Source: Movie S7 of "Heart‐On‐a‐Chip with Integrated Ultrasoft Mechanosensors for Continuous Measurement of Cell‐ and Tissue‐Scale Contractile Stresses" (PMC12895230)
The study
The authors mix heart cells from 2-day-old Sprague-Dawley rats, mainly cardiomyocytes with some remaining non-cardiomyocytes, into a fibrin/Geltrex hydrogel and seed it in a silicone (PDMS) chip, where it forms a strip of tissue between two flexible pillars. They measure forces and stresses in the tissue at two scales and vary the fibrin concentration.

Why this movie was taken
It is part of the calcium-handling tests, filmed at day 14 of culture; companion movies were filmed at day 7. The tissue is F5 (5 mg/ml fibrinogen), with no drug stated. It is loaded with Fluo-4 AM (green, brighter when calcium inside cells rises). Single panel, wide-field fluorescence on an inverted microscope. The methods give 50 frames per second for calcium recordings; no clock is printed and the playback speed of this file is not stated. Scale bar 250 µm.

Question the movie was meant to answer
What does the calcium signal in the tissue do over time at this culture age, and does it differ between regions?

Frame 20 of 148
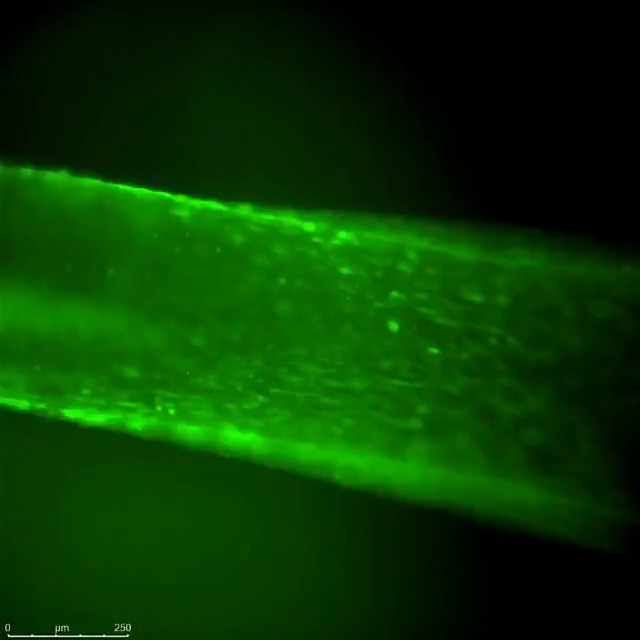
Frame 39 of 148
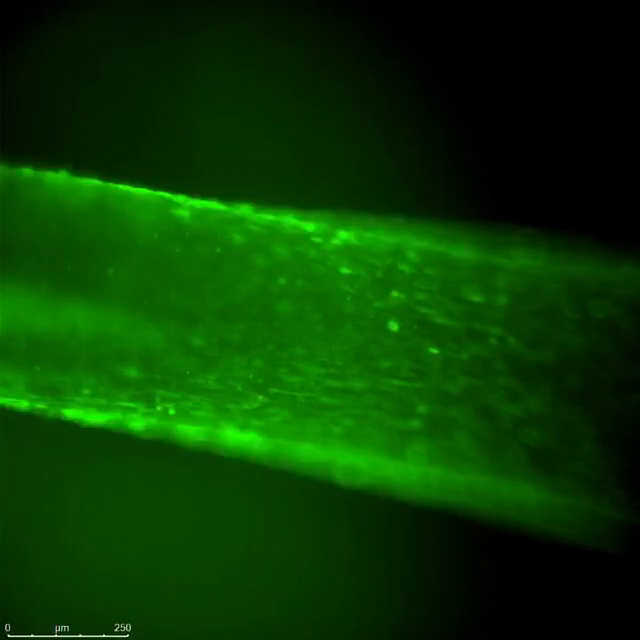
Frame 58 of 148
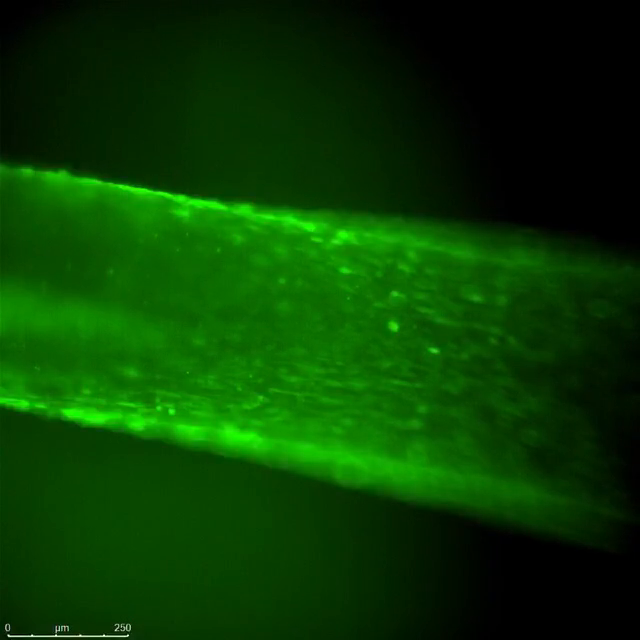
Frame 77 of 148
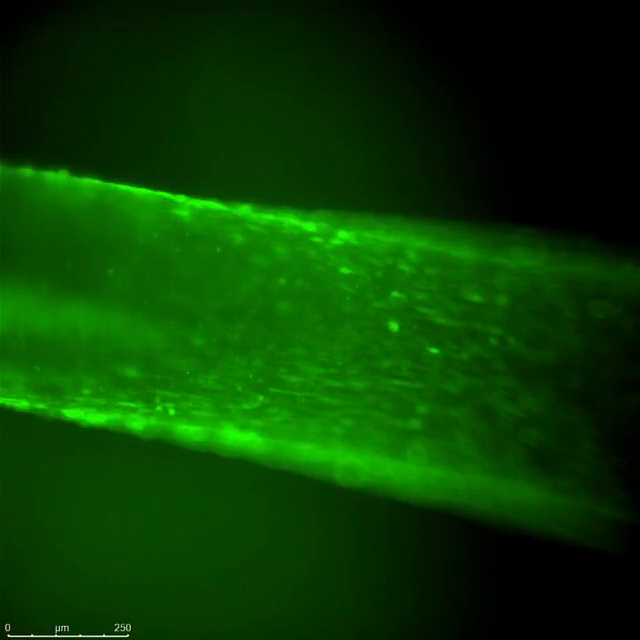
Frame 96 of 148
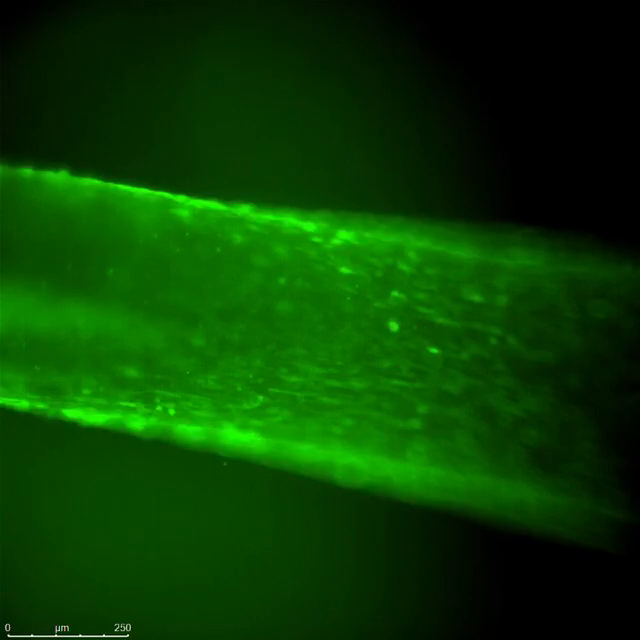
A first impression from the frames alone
A rhythmic margin segment fails to recruit the adjoining tissue. Seen: eleven Fluo-4 transients of roughly 10% recur in the same stretch. The brighter length of the same margin, the other margin and most of the interior show no response above about 1%. Known: in well-coupled cardiac tissue an impulse would reach the rest of this view within about a frame. Inference: there is a functional border inside apparently continuous, aligned tissue. Possible causes are lost gap junctions, a non-cardiomyocyte gap, inexcitable cells, or too few driving cells for the resting mass. The signal strengthens toward the edge of view, so the segment may be the visible end of a larger beating region rather than an isolated pacemaker. Repeated block at one fixed place would mean that tissue-scale stress readings average active and silent muscle.

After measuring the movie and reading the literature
A "silent" heart strip still pulses at one margin
In one two-week-old lab-grown heart strip that its makers describe as lacking calcium activity, one stretch of margin still flashes rhythmically (11 of 11 events), while no matching response above 1% was seen in the 376 neighbouring patches measured.

What cannot be tested comes first. Nobody stained, paced or voltage-imaged this site, so the identity of the active cells, and whether their neighbours could be excited, are unknown. There is one day-14 calcium movie, of one tissue.

The observation itself stands. At the dim right end of the upper margin, a patch about 200-240 µm long brightens eleven times, settling to one event about every 12 frames. All 11 events exceed every sham window, in each of its two lobes separately. They rise in two frames and decay over about five, and 81% of patch pixels brighten while none darken, so this is not flicker or simple movement. The patch is cut by the frame and does not strengthen steadily toward it.

Outside the patch, 0 of 376 tissue tiles respond above 1%, and the two that pass a p<0.01 test are fewer than chance predicts. That negative has a limit. Artificial 5% transients placed in quiet tissue mostly survived recompression, but 2% ones could vanish. A strong shared beat is excluded over most of the strip; a weak one is not. The same kind of measurement finds the shared beat in day-7 F5, where 88% of tiles follow one rhythm.

The interior is not completely silent. One cell-shaped spot flashes twice with a calcium-like time course. Two others flash three and four times but for only one or two frames, so I no longer count them as cells firing. None of the flashes tracks the margin.

The interpretation is only partly supported. Calcium activity does stop over about 65 µm, but 'fails to recruit' assumes there was muscle to recruit. The paper's staining of other day-14 tissue suggests a plainer cause: non-cardiomyocytes cover most of the strip, and some cardiomyocytes remain at the edge with disrupted connections. A surviving margin group beside tissue poor in cardiomyocytes fits best, at about 70%. Block between excitable cells remains possible, at about 15%.

The paper cites this movie as showing a lack of calcium mobilization and plots no day-14 trace. That holds for most of the field, but not for this margin. In the day-7 F10 movie, corners pulse around a nearly quiet centre and one of seven events is confined to part of the field; the paper reports irregularity there.

Too many fibroblasts are already known to stop or desynchronise engineered heart tissue (PMC5437129), and steep myocyte-fibroblast borders fail in simulation (PMC5929561). What is left is one new example and a modest correction to one sentence.

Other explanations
(a) Conduction block between excitable cardiomyocytes on both sides: about 15%. For: a repeatable border; at least one interior spot (A) shows a calcium-like flash out of step. Against: only one clear interior cell, two uncertain; no evidence that the adjoining margin is excitable.
(b) A separate bundle at another depth, projected beside the margin: about 7%. For: wide-field image, blurred patch, brighter blob ending near x 545. Against: the patch follows the margin line.
(c) The neighbour does respond, but weakly and hidden by glare or compression: about 5%. For: injection losses. Against: same margin at x 400-520 matches sham windows, 0 of 376 tiles >1%.
(d) Movement: about 1%. The segment's apparent shift is -0.13±0.03 px against 0.02 in sham windows, which does count for some local movement or a brightness bias; other regions move <=0.02 px. But 81% of patch pixels brighten and 0% darken, unlike motion.
(e) Light scattered from outside the view: about 1%; the second lobe is separated from the edge by a dimmer gap.
(f) Lamp or codec pulsing: under 1%. Background and scale bar do not follow. Whole-frame codec steps fall at frames 32, 61, 92 and 121, not on the 11-event pattern.

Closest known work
Nearest: PMC5437129 (opened in passages): engineered cardiac microtissues; above 50% fibroblasts synchronised beating is severely hampered and 62% of tissues do not beat. Same kind of cause and outcome. It sets fibroblast fractions and measures force and rate; the passages read contain no calcium map of a local remnant.
PMC12895230 (opened; source): same tissue type and the overgrowth explanation; describes Movie S7 as lacking calcium mobilization.
PMC5929561 (opened in passages): fused spheroids; impulses cross about 255 µm fibroblast blocks with about 110 ms delay; simulations fail at a steep myocyte-fibroblast boundary. Built deliberately, and conducts.
PMC5081362 (opened in passages): simulated neonatal rat strands; slow conduction and spontaneous activity at >40% myofibroblasts, block with inserts >1.2 mm.
PMC3123623 (abstract only): cardiomyocyte groups synchronised through fibroblasts.
LEFT AS NEW: only that one patch in the movie cited as silent is rhythmically active, and that its beat is not seen next door.

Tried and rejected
My first version counted three independently firing interior cells; flash duration supports one, with two uncertain. Lamp flicker, scale-bar or bath pulsing: not found. Duplicate frames: none. Beat-locked response elsewhere: 0 of 376 tiles >1%, within compression limits. Wave direction in the segment: onsets fall in the same frame, not resolvable. Moving bright spots in the bath and lower left: treated as probable drifting particles, not proven. Rate in Hz not stated: file frame rate uncertain; S5 beats every 8 frames while Fig 5A shows about 0.3 s, hinting at about 25 file frames per second and so about 2 Hz here if sampling is the same.

